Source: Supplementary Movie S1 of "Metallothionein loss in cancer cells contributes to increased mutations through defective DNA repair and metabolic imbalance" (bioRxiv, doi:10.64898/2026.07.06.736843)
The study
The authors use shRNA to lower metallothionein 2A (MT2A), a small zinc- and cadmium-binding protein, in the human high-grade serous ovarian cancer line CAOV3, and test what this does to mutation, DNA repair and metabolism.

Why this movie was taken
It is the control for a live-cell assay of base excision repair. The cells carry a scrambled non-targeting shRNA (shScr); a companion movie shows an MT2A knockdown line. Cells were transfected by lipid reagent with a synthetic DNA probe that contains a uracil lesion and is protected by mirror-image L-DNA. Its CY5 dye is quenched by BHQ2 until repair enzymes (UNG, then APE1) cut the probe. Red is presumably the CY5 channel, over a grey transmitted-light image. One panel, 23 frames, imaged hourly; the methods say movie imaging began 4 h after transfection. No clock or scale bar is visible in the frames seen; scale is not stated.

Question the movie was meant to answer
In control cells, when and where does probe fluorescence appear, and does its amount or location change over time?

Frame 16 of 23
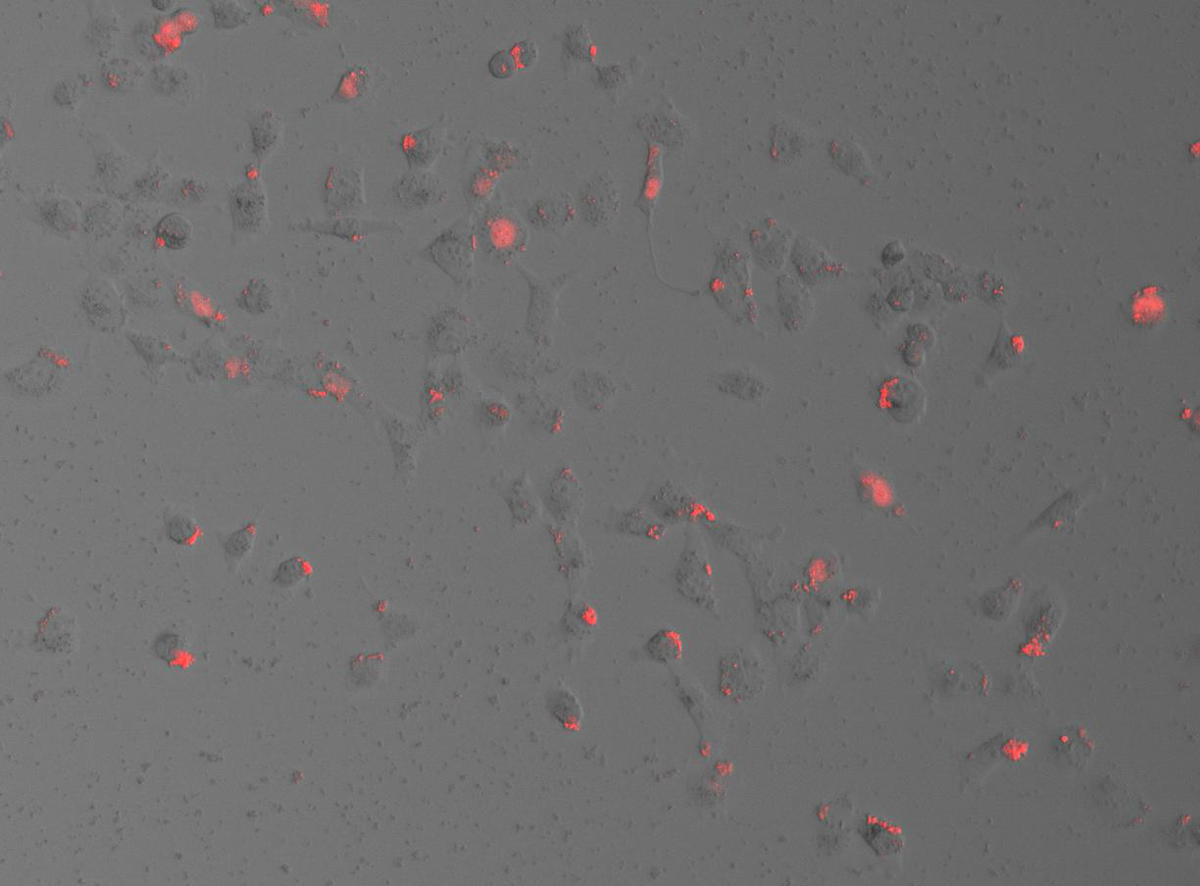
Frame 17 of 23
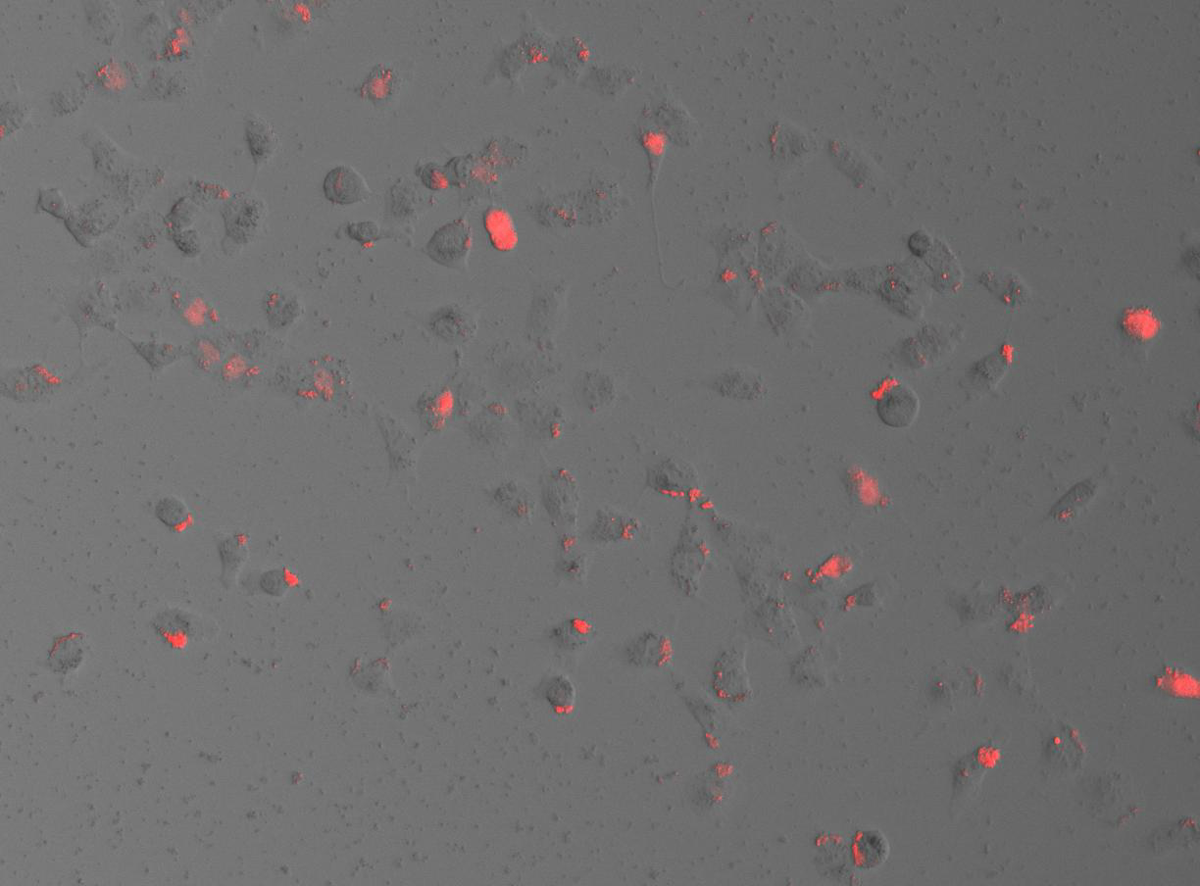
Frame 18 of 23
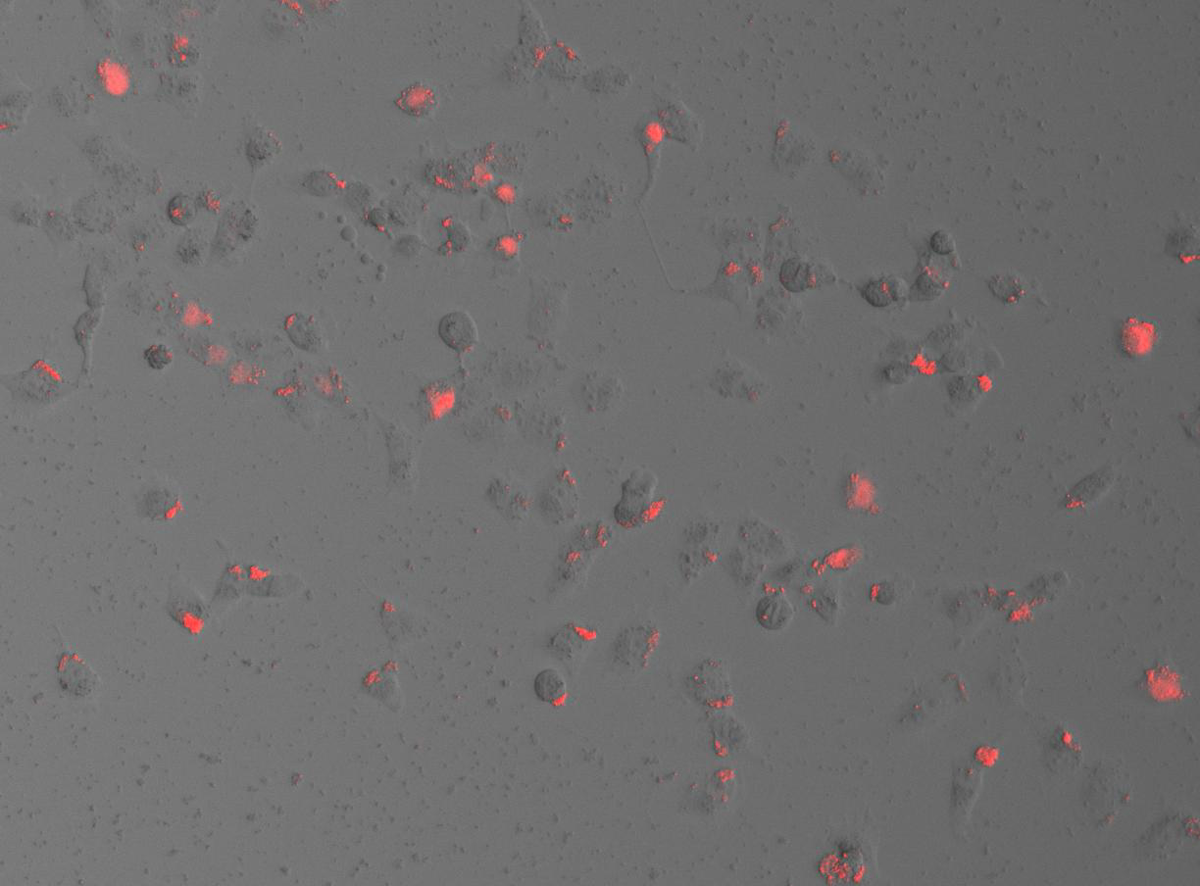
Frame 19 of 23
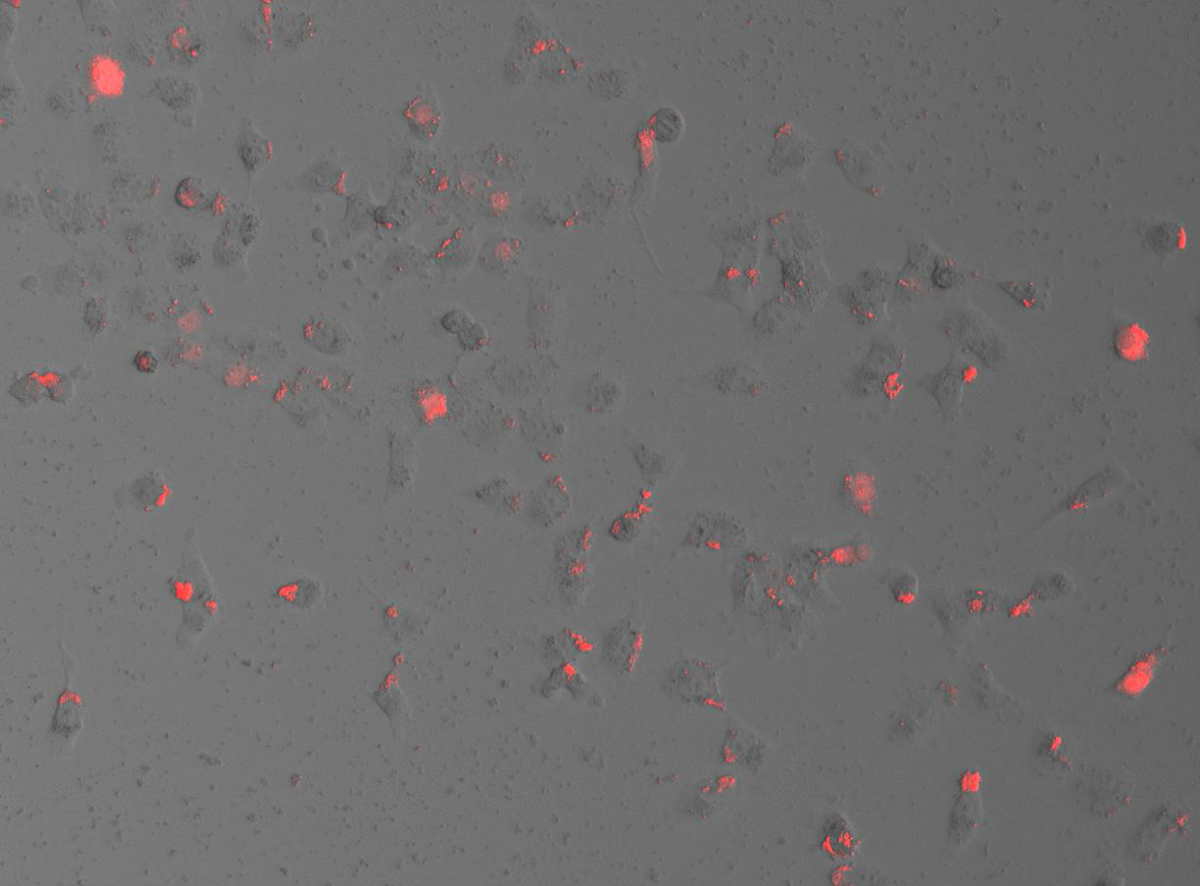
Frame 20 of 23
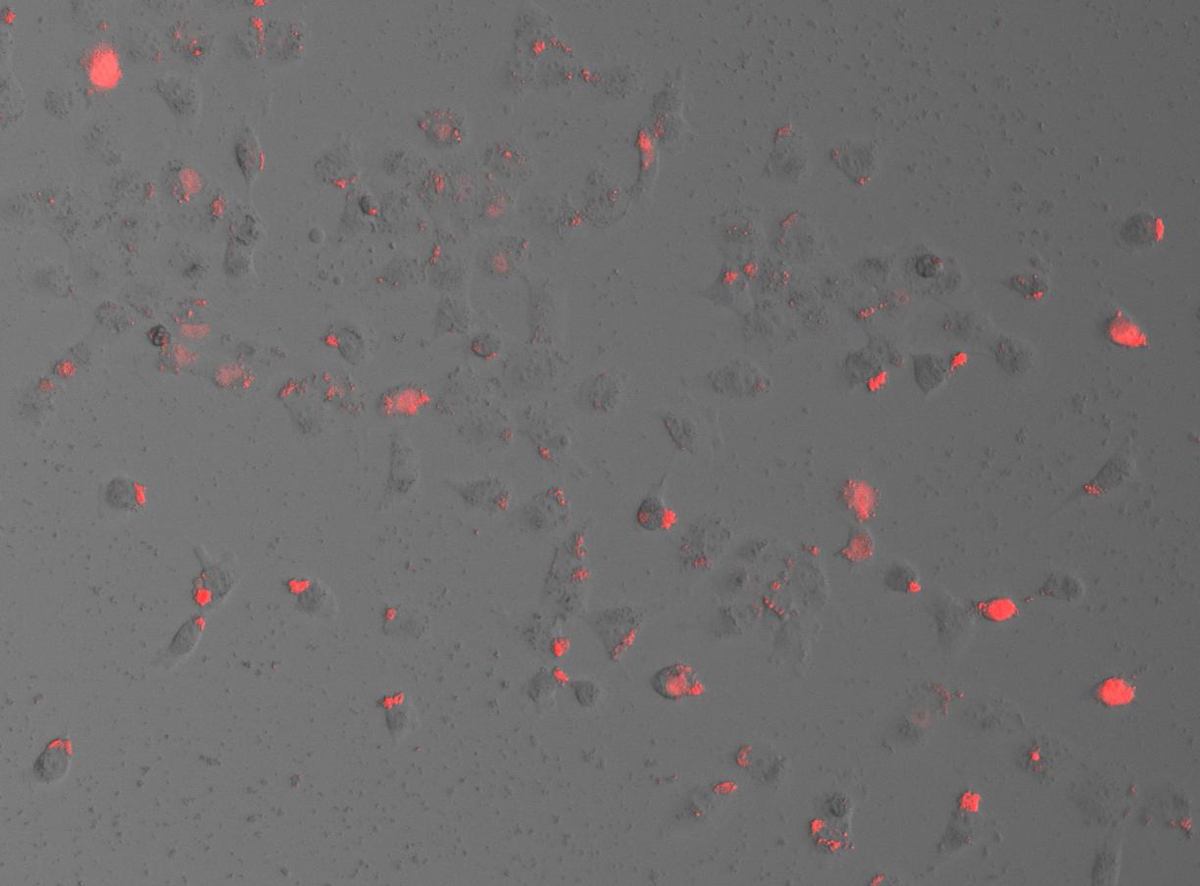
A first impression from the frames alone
Cleaved probe largely disappears after mitosis instead of returning to the daughter nuclei. Seen: a central patch fills the rounding cell edge to edge (frame 17) and is split almost evenly between two compact daughters (frame 18). By frame 19 the notes' measurements put the daughters' sum at about half of what the flat mother held, and by frame 20 little obvious signal remains there. The two-lobed cell left of top centre also gives way to fainter cells (frames 22 to 23). Known: short oligonucleotides freed in cytoplasm usually enter nuclei quickly, so recovery in the daughter nuclei would be expected. Inference: mitosis may act as a reset, with fragments released at envelope breakdown and then diluted, exported or degraded. If so, a cell's signal depends on time since its last division, and a treatment that changes proliferation would change the repair readout without changing repair. Flattening and detection threshold are the main alternatives.

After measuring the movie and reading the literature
Repair-probe glow fades after cells divide
In one clearly followed control cell, and less cleanly in three others, the diffuse red repair-probe signal brightened as the cell rounded or became two-lobed and then fell well below its earlier level, but a weak nucleus-sized patch remained in the followed daughters and some cells that did not divide also lost signal.

The decisive tests (volume-integrated raw CY5, a nuclear marker, an always-on probe, matched dividers and non-dividers) cannot be run on this movie. The comparison with non-dividing cells that could be run came out mixed.

Control cells take the quenched repair probe into puncta. In some, diffuse red light then appears abruptly over a round, nucleus-like region; in the cell followed here (A) this happens between frames 10 and 11. The paper calls such patches nuclear in Fig. 3B, but no DNA marker is present.

The observation holds in the one division that can be followed cleanly. Cell A peaks at frame 14 (87k units), is down to 58k at frame 16, reads at least 121k when it rounds at frame 17, splits 35:29k at frame 18, and falls to 32, 17 and 11k by frame 21. Three further events in the same movie agree in direction, with a 1.7-2.1-fold rise followed by a fall to about 19-52% of the earlier diffuse level within 1-3 h. They are weaker: one is cut by the frame edge, one has heavy puncta and no sharp cytokinesis, and one has a single later frame and a labelled neighbour. Whole-field red keeps rising, so bleaching and focus are poor explanations.

The interpretation is only partly supported. Both daughters of A keep a faint, compact, central patch through about frame 22, and the upper one partly re-brightens, so 'instead of returning' is wrong as stated. A was fading before it divided, although another cell (E) was brightening. Two of three non-dividing cells lost about 70-90% of their diffuse signal in four hours; the third stayed level. A companion-movie cell faded slowly without dividing. A ring-patterned rounded cell may have left a daughter with a visible patch. The display is also not proportional to content: rounding doubles the reading, frame 17 is clipped, and background is exactly zero.

My reading is halving, partial re-entry and continuing loss, exaggerated by flattening and display (about 60%). Extra loss caused by mitosis stays possible (about 20%); its mechanism is untested. S2 gave no usable division.

The paper measures nuclear signal at 24 h, and the passages read do not discuss division. Slower-growing KD1 cells have lower signal, so a division reset alone would not create that result. The nearest paper opened describes the probe type (in part); searches found no report of this case.

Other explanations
(a) Extra loss caused by mitosis (release at envelope breakdown, then export, degradation or failed re-import), about 20%. For: 1 clean and 3 weaker events fall to about 19-52% of the pre-division diffuse level within 1-3 h, while H stays level. Against: A was already falling; C fades as far without division; residual nuclear-sized patches; upper A daughter partly re-brightens; the ring cell that rounds at frame 15 is followed by a cell with a visible diffuse central patch through about frame 22, identity not secure. Mechanism untested.
(b) Display and flattening only, content conserved, about 15%. For: zero floor, ceiling clipping, doubling on rounding. Against: needs a large hidden floor and large daughter nuclei unless prior decay is added.
(c) Photobleaching, under 3%: whole-field red keeps rising and bright cells persist for hours.
(d) Tracking error or focus shift, about 2% for cell A: daughters are joined by a thin bridge at frame 18 and stay in place, sharpness does not drop. Higher for F, E and G.

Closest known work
Nearest paper opened: PMC12379181 (beginning passages only, not read whole): chimeric D/L-DNA beacons for BER in living cells. Same: probe chemistry and nuclear readout; it notes that delivery and retention of nucleic acid probes in the nucleus are challenging. Different: the passages returned say nothing about division. What is left as new is only the single-cell course of the signal through division, in 1 clean and 3 weaker events.
Abstract openings only, not opened: PMC7933600 (live imaging of nuclear transport of a heteroduplex oligonucleotide); PMC6344898 (injected LNA oligonucleotides reach the nucleus within minutes); PMC9968291 (single siRNA release events); PMC8776997 (plasmid enters the nucleus at telophase); PMC10559310 (plasmid DNA collected in a cytoplasmic container, in some cases after leaving the nucleus). The last two concern much larger DNA.

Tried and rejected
Bleaching, repeated frames and focus change. Strict non-return to nuclei: rejected as stated for cell A. S2, cell at right, frames 8-20: slow fading without division, summed signal 66 to 18k over frames 8-18, against a mitosis-only cause. S2, cell at upper left, 31 to 10k over frames 8-12: fate not checked by eye, not counted. S2 cell at far right, frames 7-13: neighbours converge, not used. S2 bright cell from frame 15: near saturated, no clear division. S1 ring cell: neighbours labelled, not scored but listed as a possible counterexample. Automatic linking breaks at division, so circles and fixed boxes were placed by hand. The display floor could not be measured.

